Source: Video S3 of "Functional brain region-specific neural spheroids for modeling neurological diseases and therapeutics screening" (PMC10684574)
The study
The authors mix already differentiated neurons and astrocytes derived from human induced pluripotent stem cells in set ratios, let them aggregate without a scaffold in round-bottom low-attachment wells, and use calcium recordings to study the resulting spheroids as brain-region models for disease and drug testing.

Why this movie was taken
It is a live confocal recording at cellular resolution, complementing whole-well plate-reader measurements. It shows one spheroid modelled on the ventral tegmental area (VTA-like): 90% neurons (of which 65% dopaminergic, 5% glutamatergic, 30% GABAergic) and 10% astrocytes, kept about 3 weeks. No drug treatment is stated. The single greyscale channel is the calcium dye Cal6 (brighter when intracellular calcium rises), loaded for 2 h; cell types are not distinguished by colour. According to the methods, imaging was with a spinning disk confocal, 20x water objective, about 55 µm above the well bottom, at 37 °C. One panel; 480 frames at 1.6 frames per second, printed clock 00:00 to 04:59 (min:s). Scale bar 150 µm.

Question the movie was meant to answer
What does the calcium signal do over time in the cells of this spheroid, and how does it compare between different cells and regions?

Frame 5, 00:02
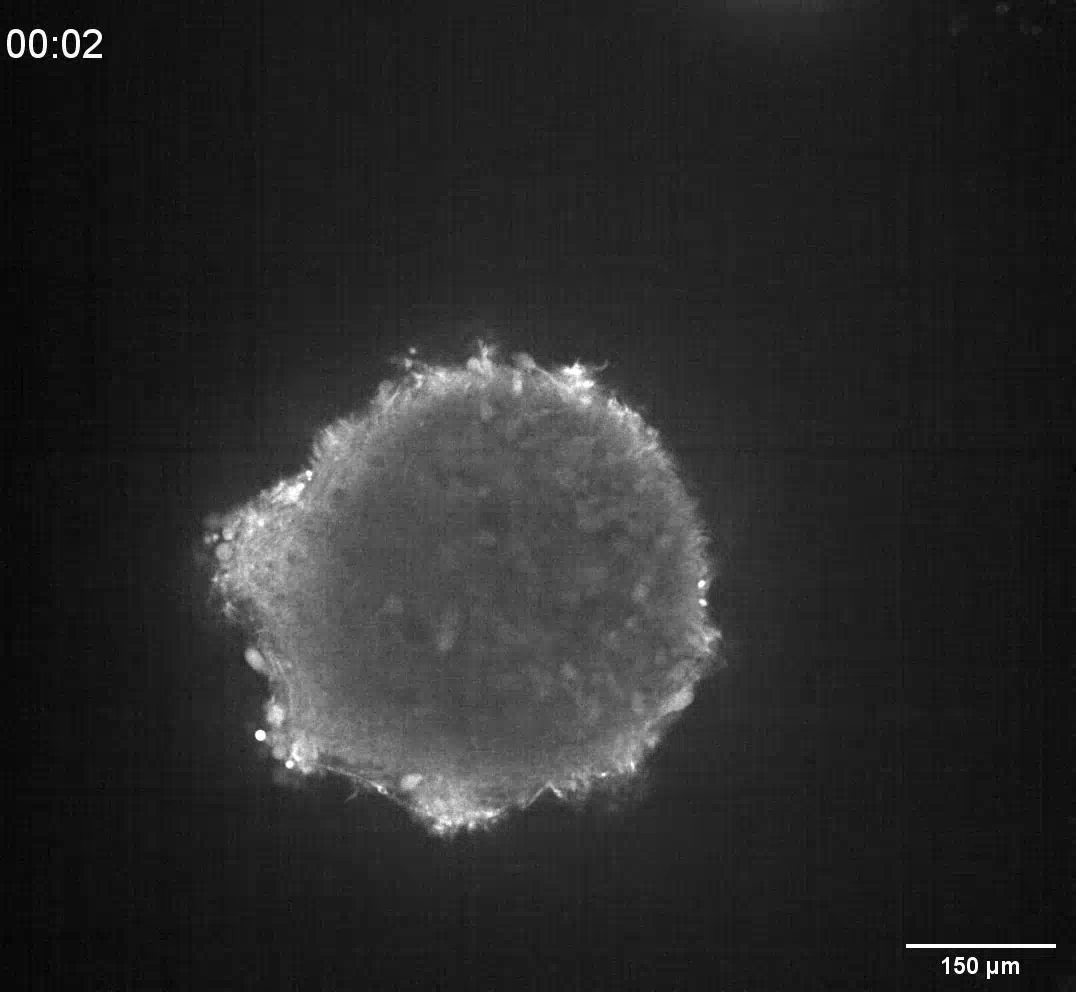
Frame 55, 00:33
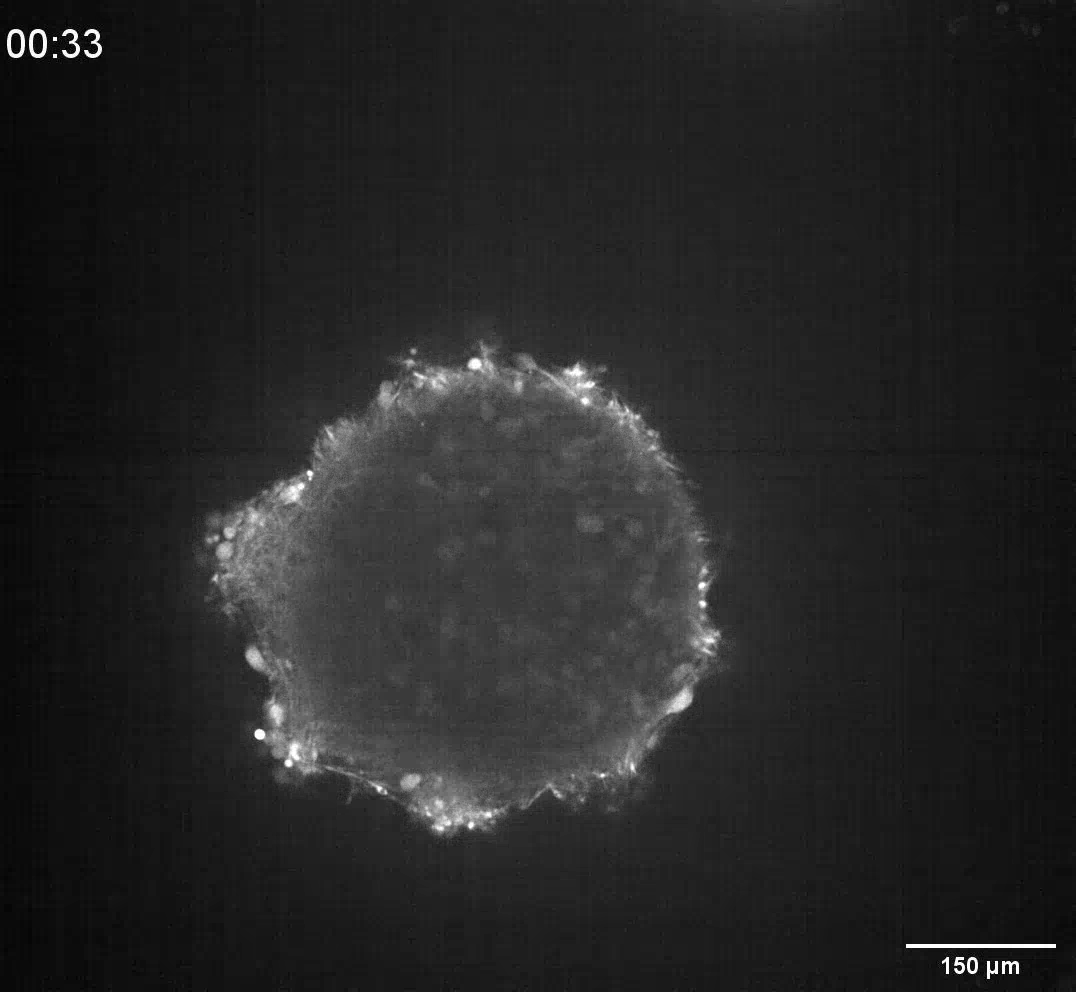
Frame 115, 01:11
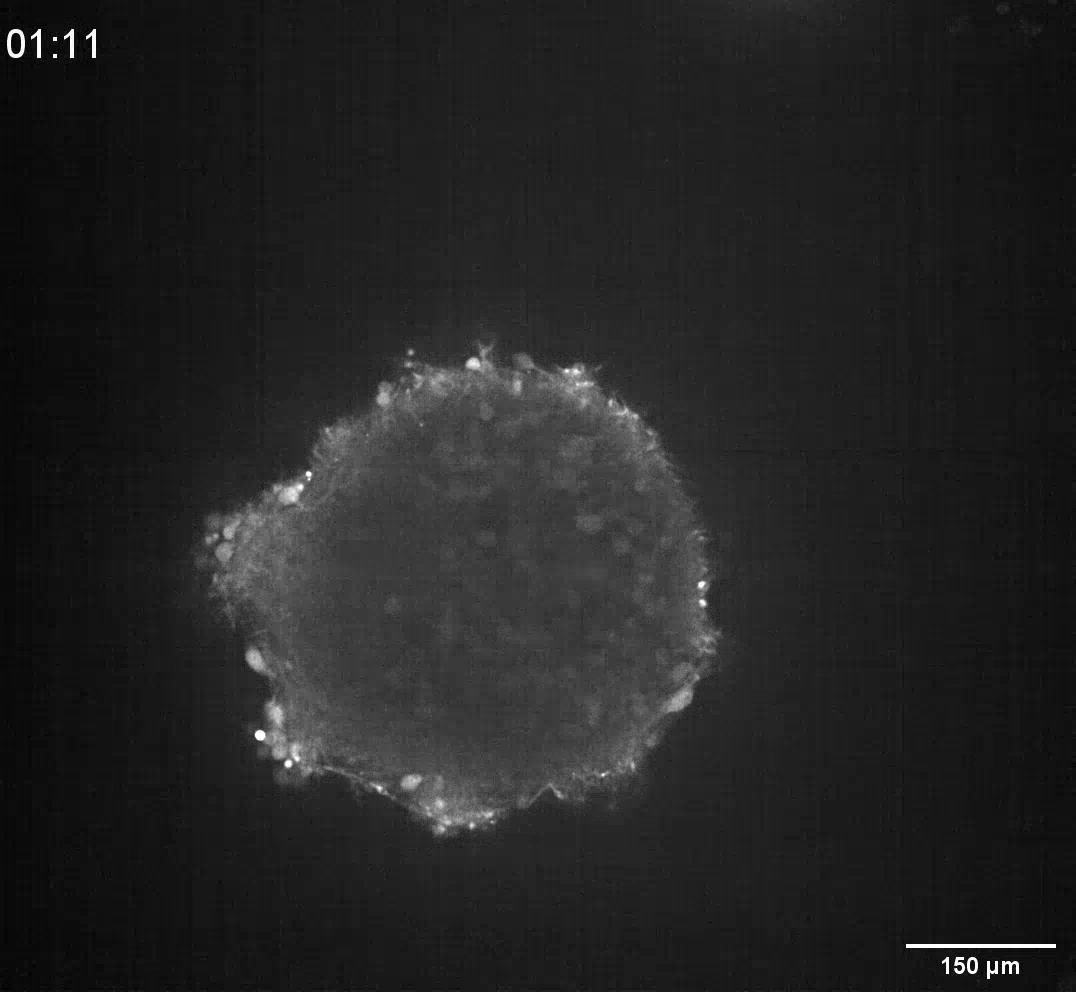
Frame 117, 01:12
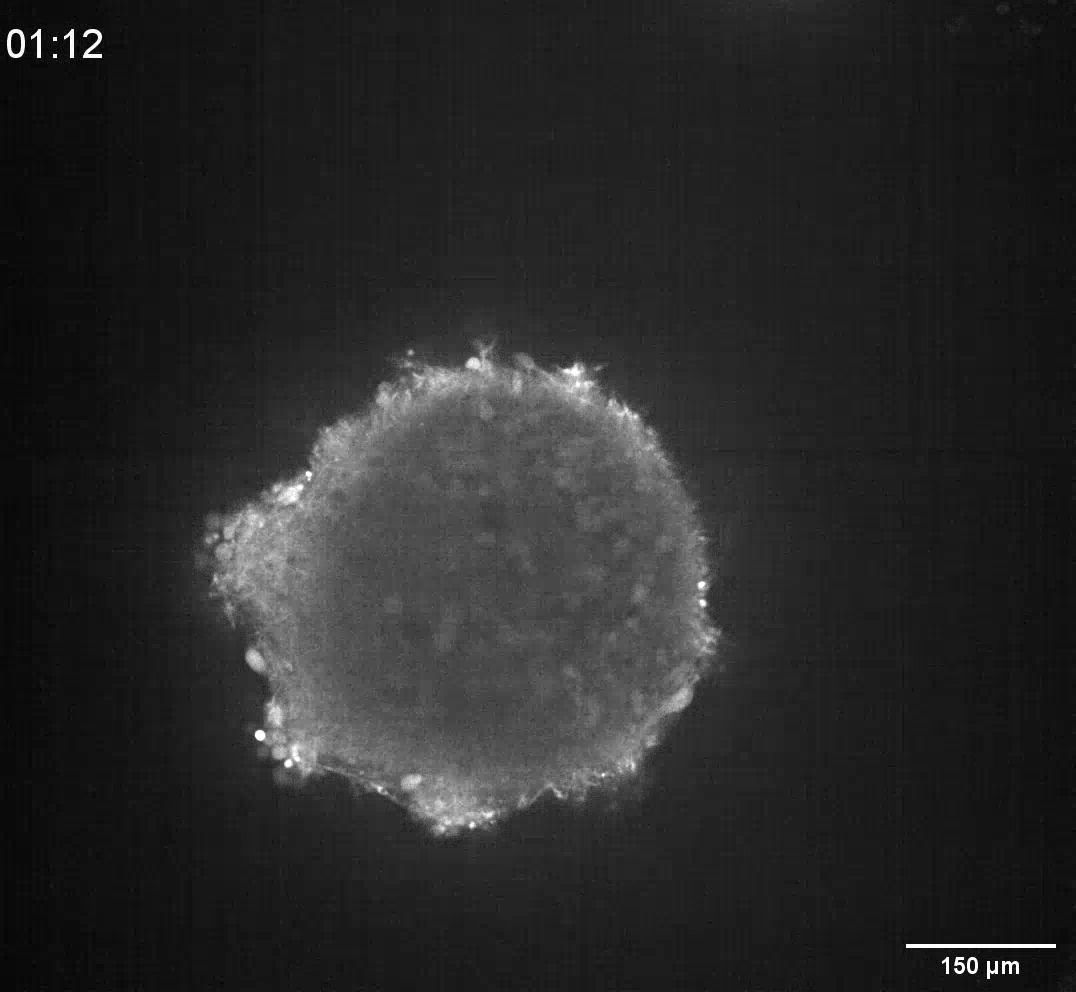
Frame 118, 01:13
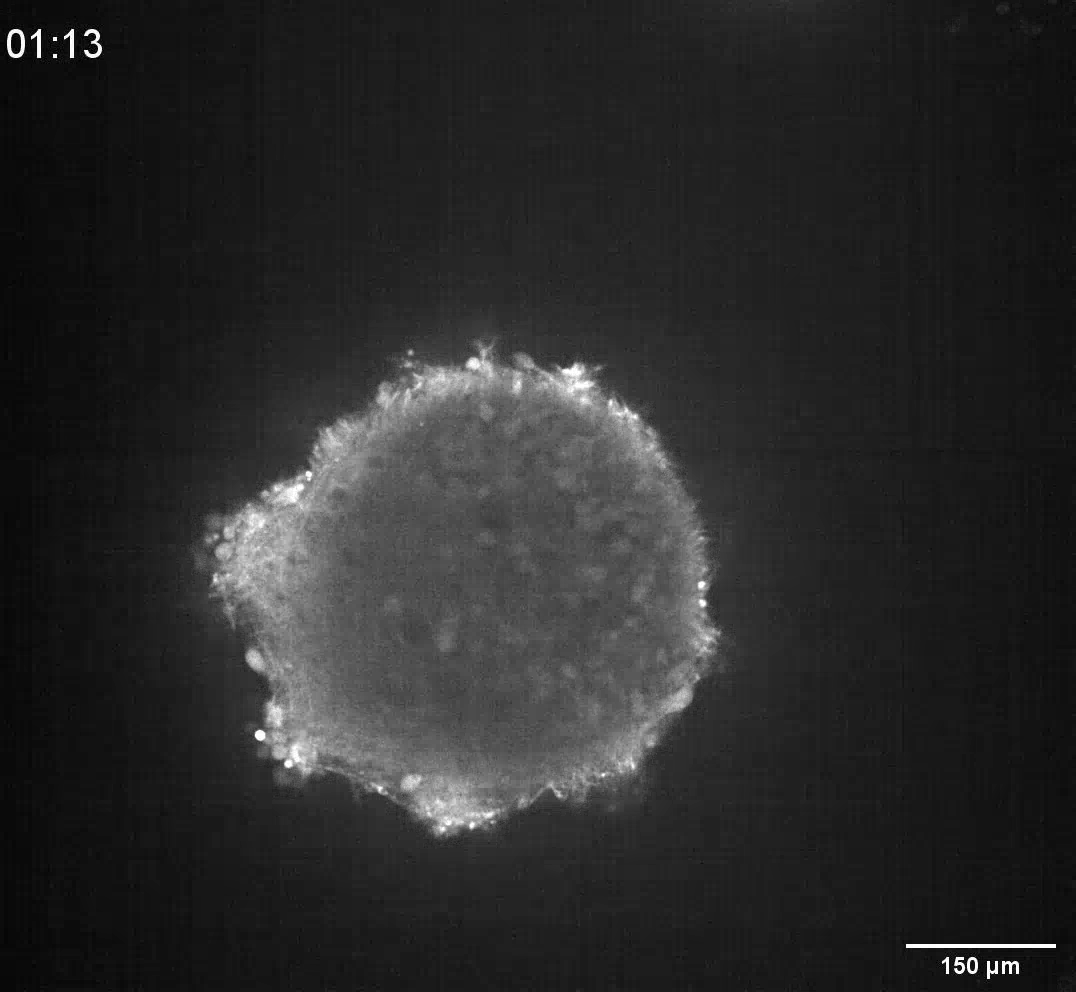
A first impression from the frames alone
Burst length is nearly fixed while the waiting time varies. Seen: the four complete bursts last 28-30 s at half height, whereas waits between onsets are about 70, 77, 65 and 81 s. Inference: termination may follow a build-up process (calcium-activated potassium current, transmitter depletion or inhibition), while ignition depends on chance excitation once the network has recovered. Plateaus this long, without separate network peaks, are a distinctive state for a small spheroid. Only four bursts support the comparison.

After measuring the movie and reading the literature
Steady burst length, variable pauses in neuron spheroid
In this one clump of human neurons, all four complete network-wide calcium bursts lasted 28 to 30 seconds while the four pauses after them ranged from 36 to 52 seconds; what sets either time was not tested.

The observation holds for this spheroid. It switches as a whole between a quiet state and an active plateau. At half height, 4 of 4 complete plateaus last 28.2-29.7 s, a spread of about one frame, while the quiet gaps are 42, 49, 36 and 52 s. With four of each, the difference in spread is significant but fragile (p=0.009 for gaps, p=0.04 for onset intervals). Rim, bulge and core agree, though shared scattered light means they are not independent. Constancy belongs to the population envelope: burst 4 sags by about a quarter and recovers, so at 75% height it lasts only 18 s and duration CV rises to 15.6%. Small ROIs are too noisy to show constancy cell by cell.

Artefacts do not explain it. Never-clipped pixels give the same durations and baseline and peak levels are stable. Fitted decay is about 2 s in the PFC-like movie and 5 s here, far shorter than the plateau.

No second VTA-like live movie exists. A printed trace of a different VTA-like spheroid (Fig. 4b) shows the same contrast, bursts 27-29 s and gaps 39-55 s; the Fig. 6a vehicle trace is too coarse to decide. Both other dopamine-rich mixes I read go against a general rule: 100% dopaminergic has little contrast, and 90/10 is reversed (by eye). The claim covers two spheroids.

Mechanism is untested here. Build-up of adaptation, then recovery with a looser start, is a standard account of network bursts. GABA-A inhibition as terminator is disfavoured, because bicuculline gives narrower, more frequent bursts in the paper's VTA-like spheroids. Potassium current and transmitter depletion have not been tested.

Small spheroid-wide bumps appear 10-14 s before onset in 3 of 4 gaps here, and about 11 s before onset in 2 of 3 gaps in Fig. 4b; in each the bump-free gap is the shortest. They may be failed ignitions, but longer gaps also leave more time for a bump, the measure was chosen after seeing the data, and the 100% dopaminergic trace has a bump before its shortest gap.

The paper plots such plateaus and measures width and spacing; I found no comparison of their spreads and no mention of the bumps in what I opened. Supplementary Figs S5 and S7 were not viewed. Near-constant burst duration is reported for cortical cultures (PMC3795681, abstract only), and superbursts of tens of seconds for hippocampal cultures. This is a modest new case of known behaviour. The next step is counting bumps against gap lengths in the existing 10 min FLIPR recordings.

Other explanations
1. Small-sample luck: about 25%. For: four bursts; 2 of 2 other dopamine-rich mixes lack a clear contrast. Against: p=0.009, same pattern in the Fig. 4b spheroid.
2. Dye kinetics, saturation or clipping: under 3%. Against: fitted decay 2-5 s, never-clipped pixels agree, dip visible on plateau.
3. GABA-A inhibition ends the burst: about 10%. Against: Fig. S6 VTA-like trace under bicuculline shows narrower, more frequent peaks, not prolonged ones (text). D2 block widens peaks and the memantine trace is narrow, so dopamine and NMDA receptor signalling affect the active phase; none is isolated as terminator.
4. Depletion/refill with preceding wait setting burst length: not supported, not excluded. Duration versus preceding gap r=-0.53 (n=3), versus following gap +0.31 (n=4), uninformative. In both Fig. 3b traces the longest bursts come late, so slow drift is also possible there.
5. Bumps are a consequence of a longer wait rather than its cause: about as likely as the failed-ignition reading; cannot be separated.
6. Pure memoryless ignition: unlikely; gap CV 16% is far below 100%.

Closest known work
Nearest opened: PMC5808224 (passages), a model in which adaptation rises during a burst to a threshold value that ends it, then relaxes; no inhibition needed. Same: the proposed mechanism. Differs: theory, much shorter bursts.
PMC5802926 (opened, a check, passages): hippocampal cultures with 10-30 s superbursts made of short bursts; cites superbursts at irregular intervals. Differs: electrode data, fixed duration not claimed in passages read.
PMC7900541 (opened, a check, passages): cortical Up/Down states, both durations vary widely (Up 0.51±0.33 s). Contrast.
Nearest by content but NOT opened (abstract opening only): PMC3795681, cortical cultures under bicuculline whose network spikes have 'relatively constant durations' while intervals were the more interesting variable, with adaptive mechanisms modelled.
PMC5582872 (abstract only): variable Up and Down durations.
Left as new: the same contrast, at about 29 s burst length, in two dopamine-rich human VTA-like spheroids, and the uncommented pre-burst bumps.

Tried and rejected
Dye kinetics and clipping (rejected). Duplicate or spliced frames (none). Duration-wait correlation (n=3-4, uninformative). Per-ROI constancy (noisy, CV 18%; 24 of 260 ROIs anti-correlated, but band-pass subtraction of bright surroundings can create that, so no claim). Comparison with S4 widths (under-sampled). Generalising to all dopamine-rich spheroids (came out against). A first cell-analysis script failed and one returned nothing.

